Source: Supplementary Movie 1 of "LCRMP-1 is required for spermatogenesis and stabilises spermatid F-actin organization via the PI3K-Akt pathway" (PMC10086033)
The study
The authors made mice lacking LCRMP-1, the long form of the actin-related protein CRMP-1, by replacing its exon 1a with eGFP. They compare Lcrmp-1 −/− males with wild-type (Lcrmp-1 +/+) males in fertility, sperm and testis structure.

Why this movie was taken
It is the original video behind the sperm motility measurement. Spermatozoa were released from the dissected epididymis into Krebs–Ringer medium, incubated for 15 min at 37 °C in swim-up and swim-out steps, and collected from the uppermost 90% of the suspension by volume. Two panels: left Lcrmp-1 +/+, right Lcrmp-1 −/−, as labelled. Transmitted-light view, no fluorescent marker. The coloured lines are trajectories drawn by OpenCASA software: white slow, yellow moderate speed, red fast. Three 10 s videos were recorded per mouse; no clock is printed, and the playback speed of this file is not stated. Scale bars probably 50 µm (given for the matching figure).

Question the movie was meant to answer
How do epididymal sperm move in each genotype, and does their movement differ between the two?

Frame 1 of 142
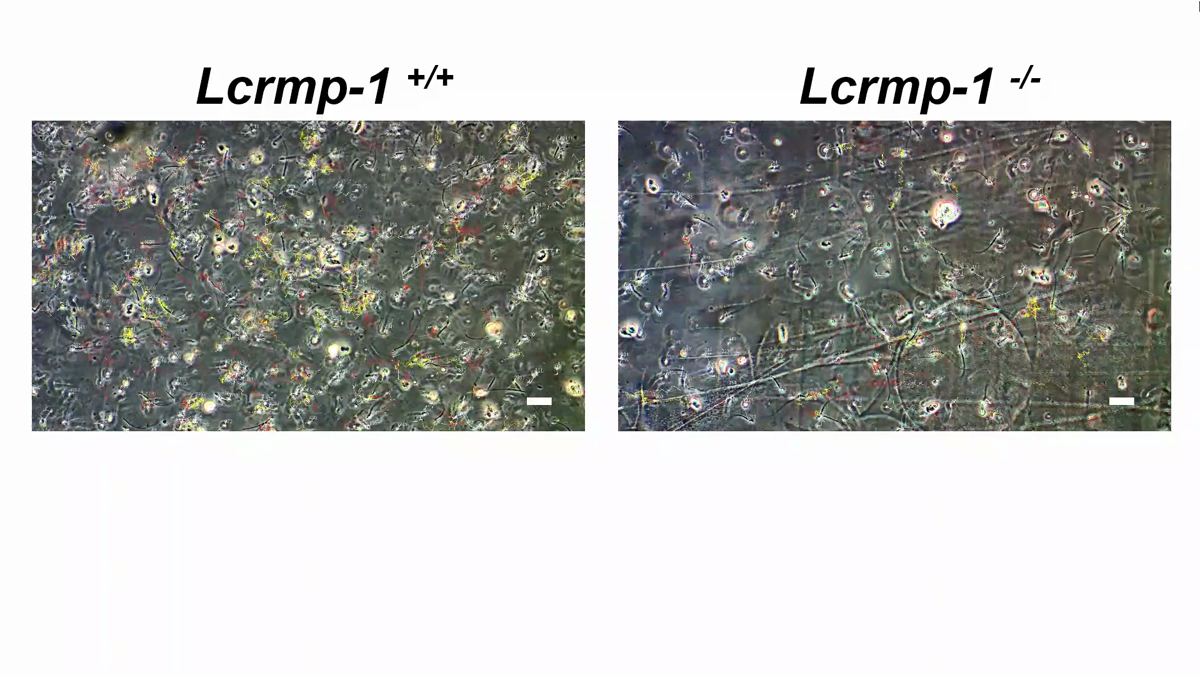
These are mature mouse spermatozoa released from the epididymis, each with a hooked head carrying the DNA, a midpiece packed with mitochondria and a flagellum roughly 120 µm long. Dynein motors, fuelled by ATP, slide the axonemal microtubules to bend the tail; in a medium like this, bicarbonate and calcium normally raise cAMP and strengthen the beat. LCRMP-1 is related to actin regulation, so its loss might act earlier, while sperm are built and released in the testis. The experiment asks whether the finished cells still swim normally.

The wild-type field is crowded with sperm and carries many tracks, a good share in the moderate and fast classes. Most are short and tangled, which could mean cells beating in place, but crowding can also make the software break paths or swap cells. OpenCASA sorts tracks by speed along the winding path (PMC6355034), so a fast class need not mean progress. The knockout field holds fewer sperm and fewer tracks, but some reach the moderate and fast classes, and one zigzags fairly straight for about 100 µm in the upper middle, so motility is probably not abolished. The long lines crossing it far exceed a flagellum and are probably scratches or fibres.

Because tracks are already drawn, they summarise the software's analysis, not movement seen so far. Fewer cells also yield fewer tracks, so the motile fraction cannot yet be compared.

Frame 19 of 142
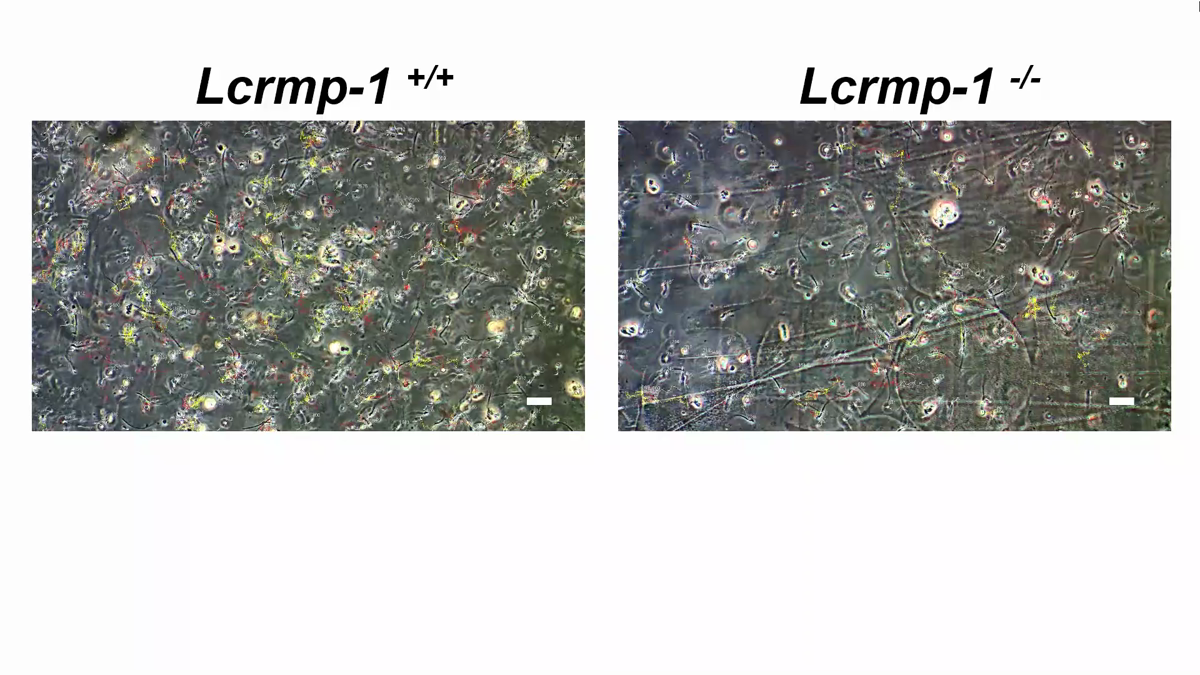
Wild-type sperm swim, and their tails can be seen beating. In the middle of the field one sperm emerges from a cluster and advances about 80 µm by frame 17, its flagellum bowing to one side, straightening and bowing to the other, as expected when dynein on opposite sides of the axoneme takes turns to slide the microtubules. Other wild-type sperm cross the field in different directions, so a current is not carrying them. Large round bodies, which have no beating tail, creep only a few micrometres, and many rod-like sperm stay put, so active cells lie among stuck or inactive ones.

Some knockout sperm also progress. One climbs about 50 µm along the zigzag moderate-speed track in the upper middle, its blurred head shifting from side to side, and another moves leftward above it. They therefore have working axonemes. Most other knockout cells hardly move. The drawn tracks do not grow or shift in either field, so they summarise the whole recording, not what is happening now.

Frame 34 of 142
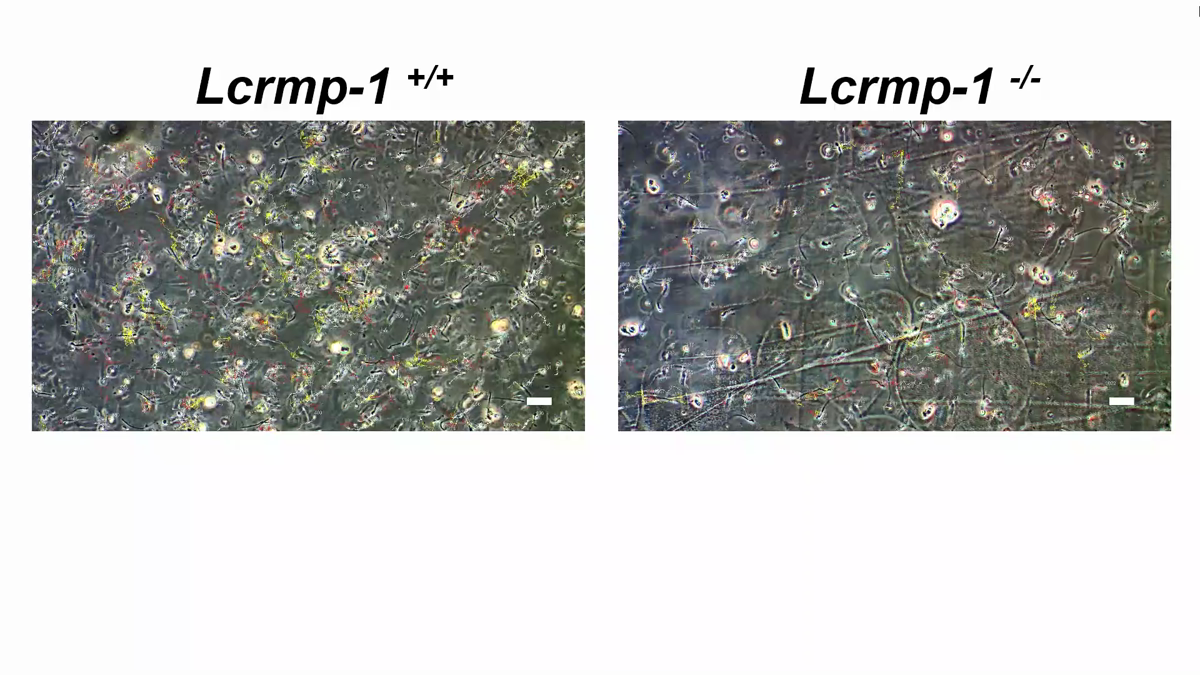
Both genotypes keep swimming. Several wild-type sperm pass between stationary round bodies and head-held neighbours, bending their tails as they go and heading in unrelated directions, which fits self-propulsion. Other wild-type sperm remain at one site and only swing their tails or heads; attachment of the head would do this, because the flagellum then turns the cell about its anchor. In other recordings, mouse sperm tethered at the base of the head do spin in this way (PMC4354980).

In the knockout, the sperm climbing the upper-middle track continues for roughly another 25 µm and nears its upper end, while its neighbour goes on moving left. Their dynein and ATP supply evidently still work. Most other knockout cells hardly change position, and could be immotile, dead or stuck. The tracks themselves stay fixed at the same sites.

Beneath this swimming, several loose wild-type round bodies have drifted about 10–15 µm in a common direction since the first frame while others hold still, so a slow flow past attached cells adds a little to the displacement.

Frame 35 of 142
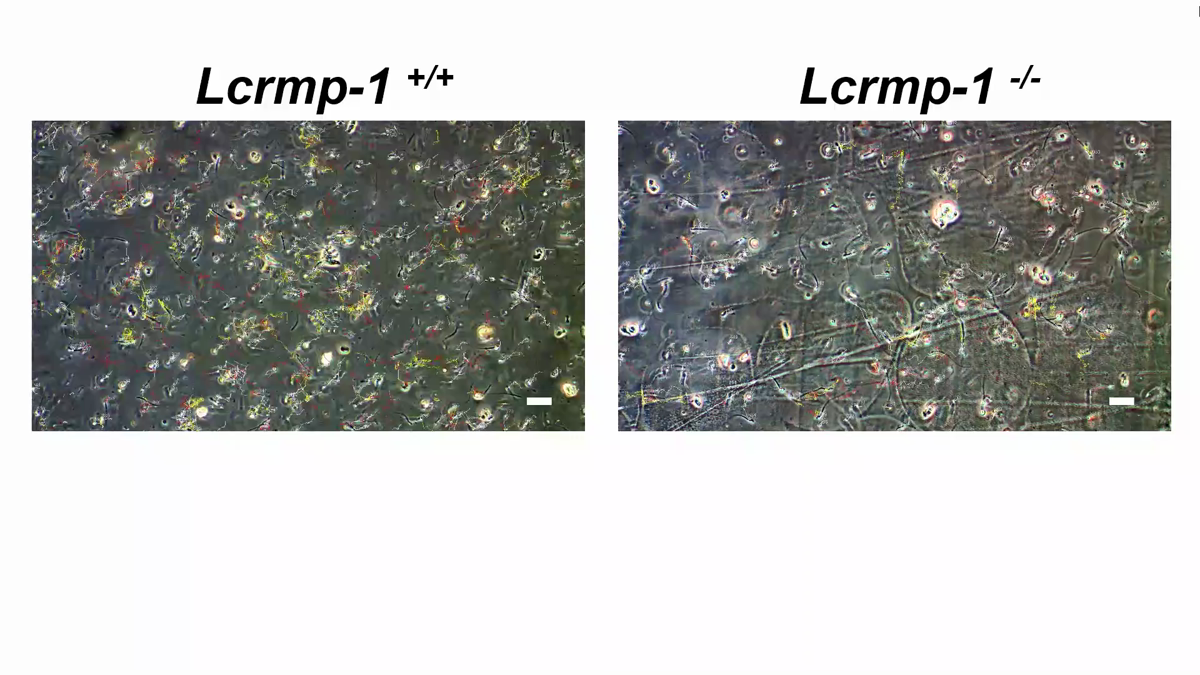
The wild-type cells change too abruptly here to read as swimming. In a single frame most head-and-tail outlines are replaced, and several round bodies, probably loose epididymal or immature cells without a beating tail, jump roughly 20–35 µm, if the scale bar is 50 µm, in broadly the same direction. Other round bodies, presumably attached to the glass, hold still. The jump runs opposite to the slow drift of the preceding frames, as if the loose cells had been put back upstream. A restart of the wild-type clip at an earlier moment explains that best; no flow reverses and covers this distance in one step while leaving the knockout cells undisturbed.

The moderate and fast tracks stay at the same sites while the cells beneath change, which confirms that they are a fixed record. The jump therefore says nothing about flagellar power or a genotype difference. Knockout sperm continue their small steps without interruption.

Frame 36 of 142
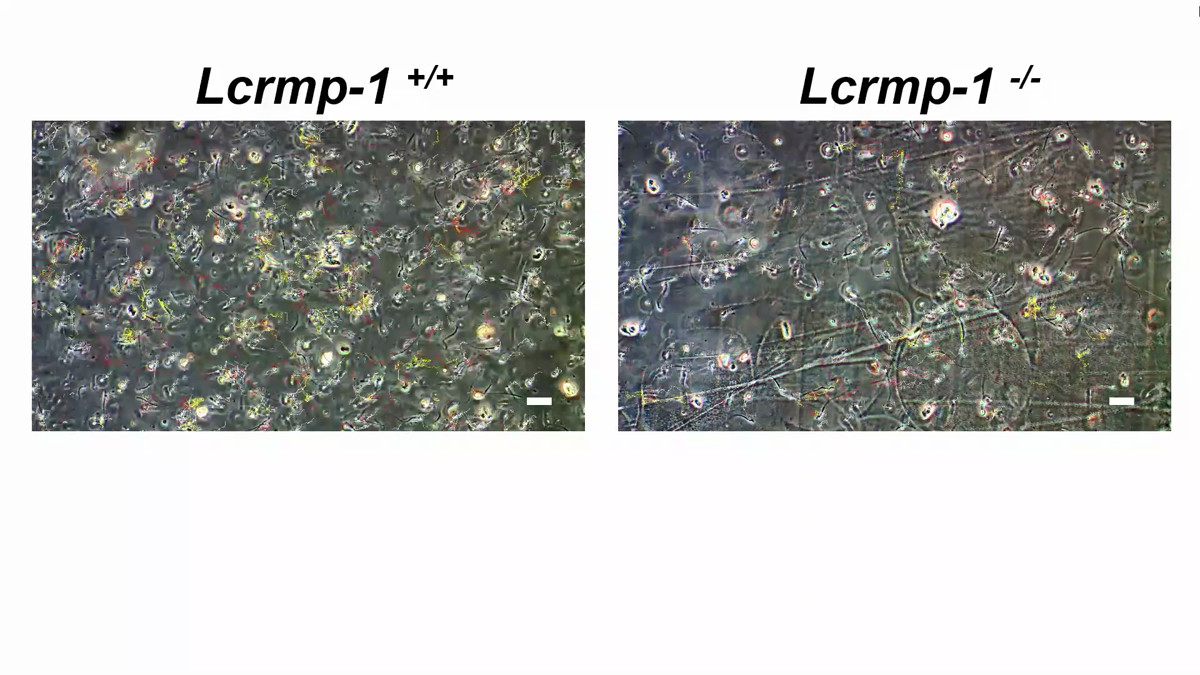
The wild-type suspension shows no clear new movement over this single step. The round bodies that jumped a frame ago now hold their places, and the moderate and fast tracks stay on the same sites. Many small outlines and faint rings do appear between the tracked cells, some of them heads and tails slightly out of focus and some the software's own fine tracks and numbers. Dozens of sperm could not swim into view together while everything around them stays still, so this is fine detail returning after the clip restarted, and no measure of flagellar beating.

The loose bodies do not keep moving at the speed of the jump, which agrees with a restart and leaves only the slow drift seen earlier as real transport.

Knockout sperm show no obvious change, which over one frame cannot distinguish immotile cells from slow ones.

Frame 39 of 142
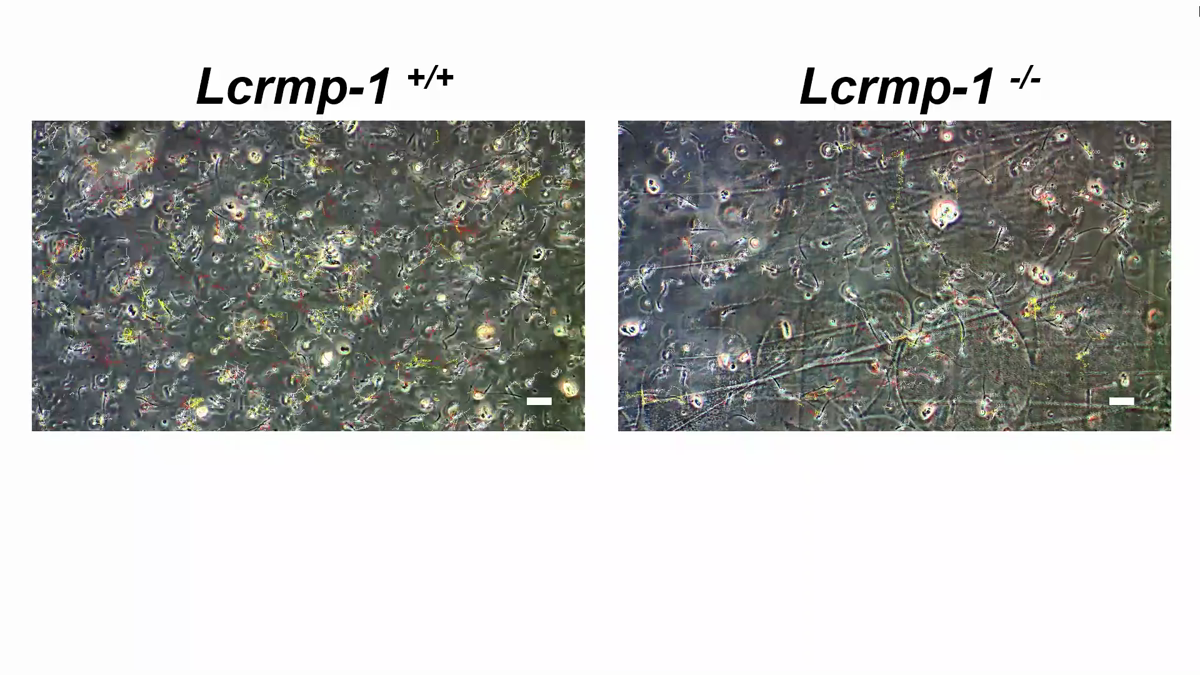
Wild-type sperm are frozen over these three steps while knockout sperm keep moving. Every wild-type head, tail and round body keeps its place and outline, including cells that were swimming moments earlier. Dozens of flagella would not stop together; in a bicarbonate medium mouse sperm beat about nine times a second in other recordings (PMC4354980). The clip is being held after its restart, so this stillness is no sign of ATP loss or dynein failure.

In the knockout, the sperm heading left in the upper part of the field swings its head to a new angle, and the one near the top of the straight track shifts slightly. The axonemes of these two cells are therefore active now. Most of their neighbours do not visibly change, but three frames are too few to call them immotile. The apparent advantage of the knockout here comes from the held wild-type picture and is not a genotype difference.

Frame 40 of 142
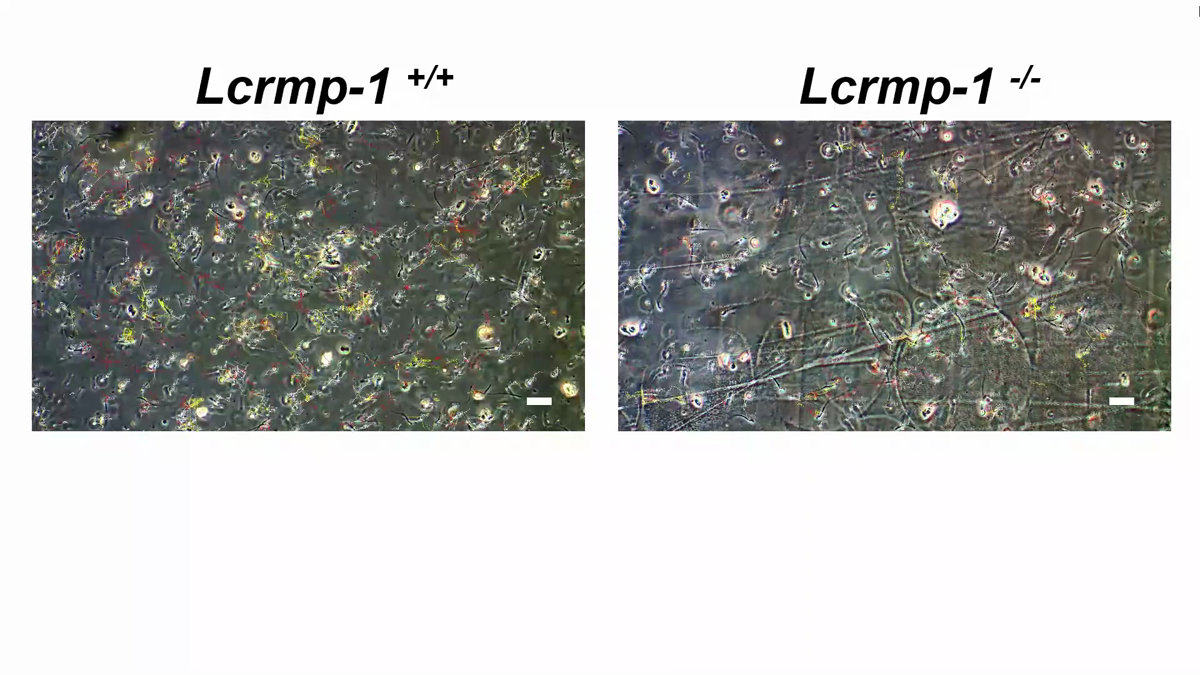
Wild-type sperm still do not move over this step; their fine detail only fades. Many faint heads, tails and rings between the tracked cells blur at once, and a hazy patch in the upper left, probably out-of-focus material, dims, while the round bodies and darker, rod-like cells keep their places. Flagella swinging through focus would change cell by cell, not all together, so this is lost picture detail in a clip that is still held, and neither a beat nor a pause in dynein activity.

Knockout sperm change very little. The two swimmers in the upper part of the field move by no more than a few micrometres, as expected of slow cells over one frame. The steadier look of the knockout field beside the fading wild-type field is therefore no hint of reduced motility. The tracks stay where they were.

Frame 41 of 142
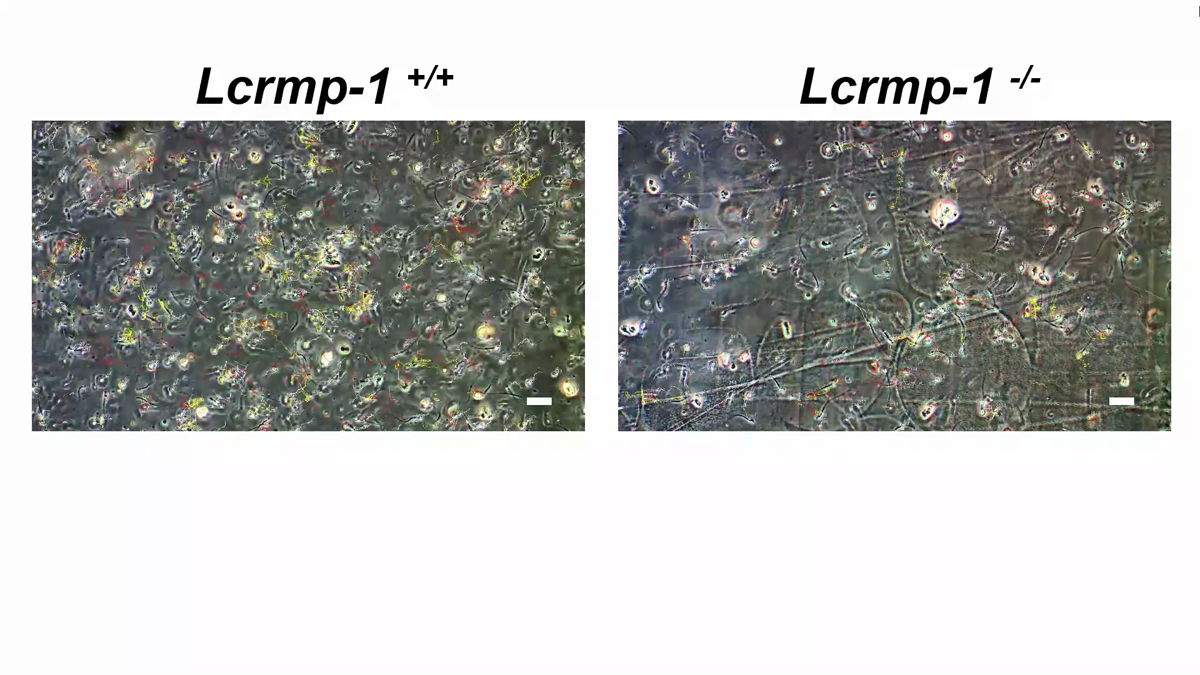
Wild-type sperm show no swimming over this step. Faint heads, tails and rings reappear between the tracked cells, and the haze in the upper left brightens again, all in the positions they held two frames ago. Sperm driven by their own flagella would not return to the same places and bends together, so this is fine detail coming back, as at frame 36, in a picture that is still held after the restart.

Knockout sperm go on with small individual steps: in the upper part of the field the leftward swimmer changes the angle of its head, as a bending tail would make it do, while most neighbours stay put. The flicker in the wild-type field does not measure dynein-driven bending, so the contrast between the panels carries no information on motility here.

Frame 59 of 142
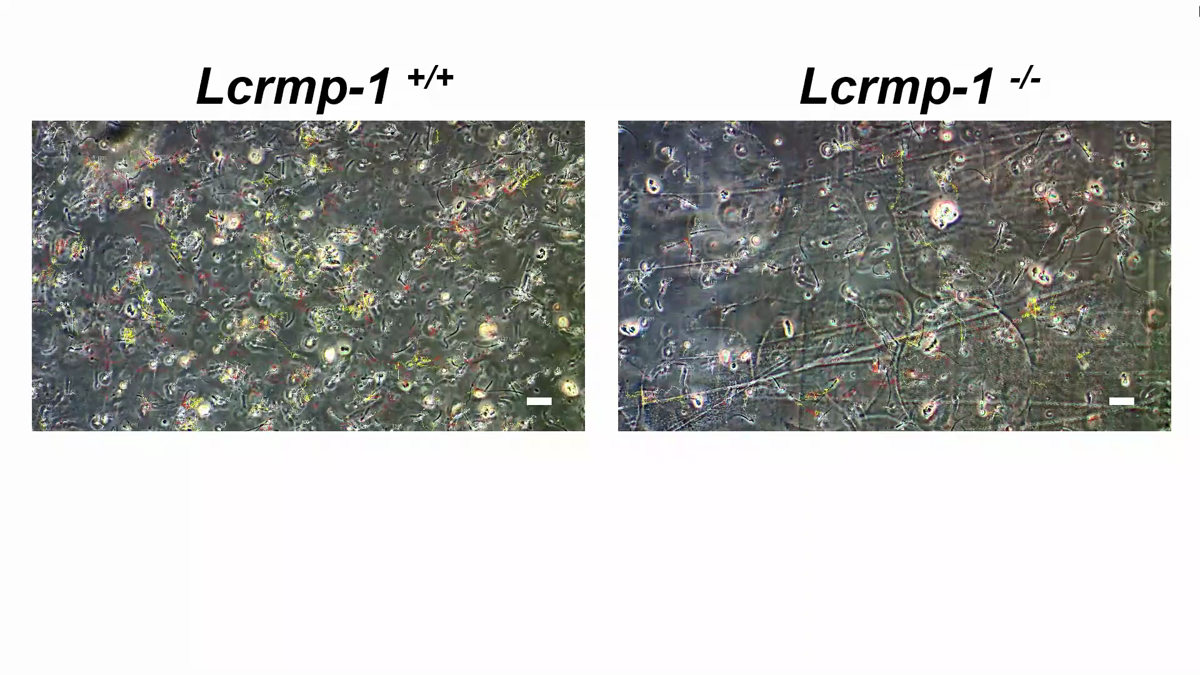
Wild-type sperm swim again now that the clip is moving. Over these 18 frames many heads and tails leave their places and others arrive, going in unrelated directions, the clearest of them covering several tens of micrometres. Unrelated headings argue for propulsion by each cell's own flagellum. Several round bodies without a beating tail creep only about 7–10 µm, mostly in one common direction, and most of the others hold still, so a slow drift past attached cells continues. A touching pair in the upper left moves a different way, by roughly 15–20 µm, perhaps pushed by sperm striking or stirring beside it.

Knockout sperm are fewer but not still. The leftward swimmer in the upper part of the field advances about 50 µm, while the sperm that climbed the straight track stays near its upper end. Most other knockout cells and round bodies keep their places. The larger turnover in the wild type fits more swimming cells, though its greater density alone would also produce more movement. The tracks remain at the same sites.

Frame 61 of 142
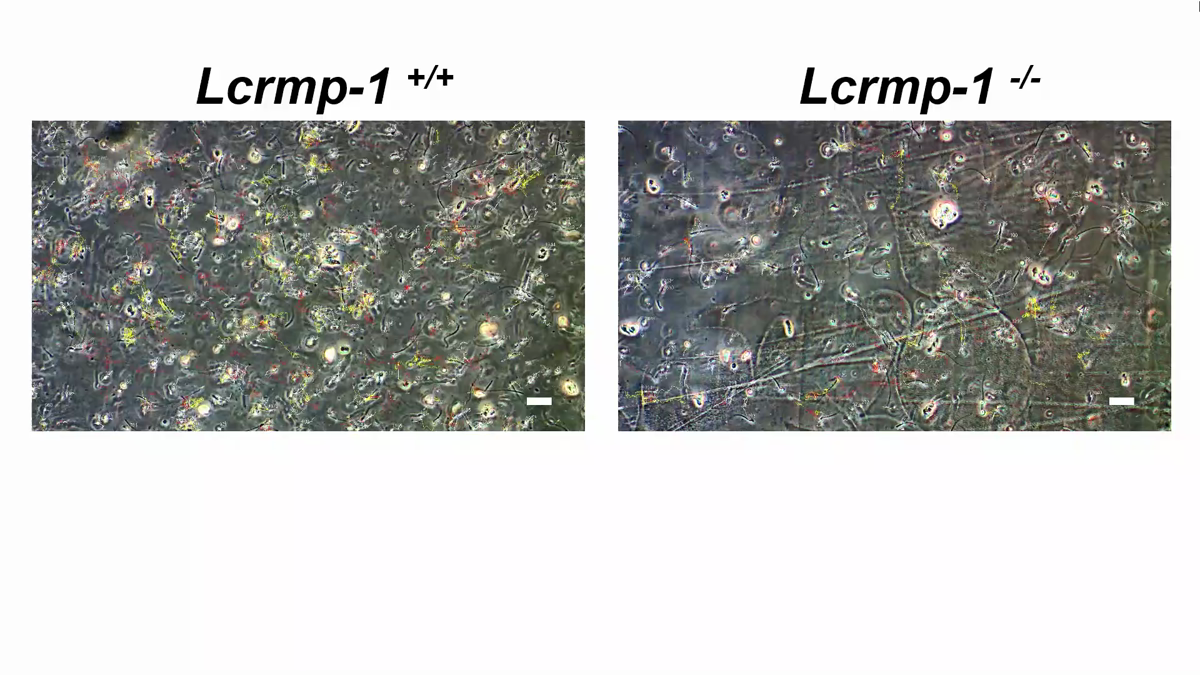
Wild-type sperm change little by little over these two steps. Individual heads and tails shift in scattered patches between round bodies and rod-like cells that hold their places, as expected when some cells swim a few micrometres per frame among attached neighbours. The slow creep of passive bodies would cover only about 1 µm in this time, too little to see, so their stillness is expected.

Knockout cells show the same kind of change at fewer places, and most remain where they were. Two frames are too short to separate immotile, stuck and slow sperm, and they add nothing new to the comparison of the genotypes.

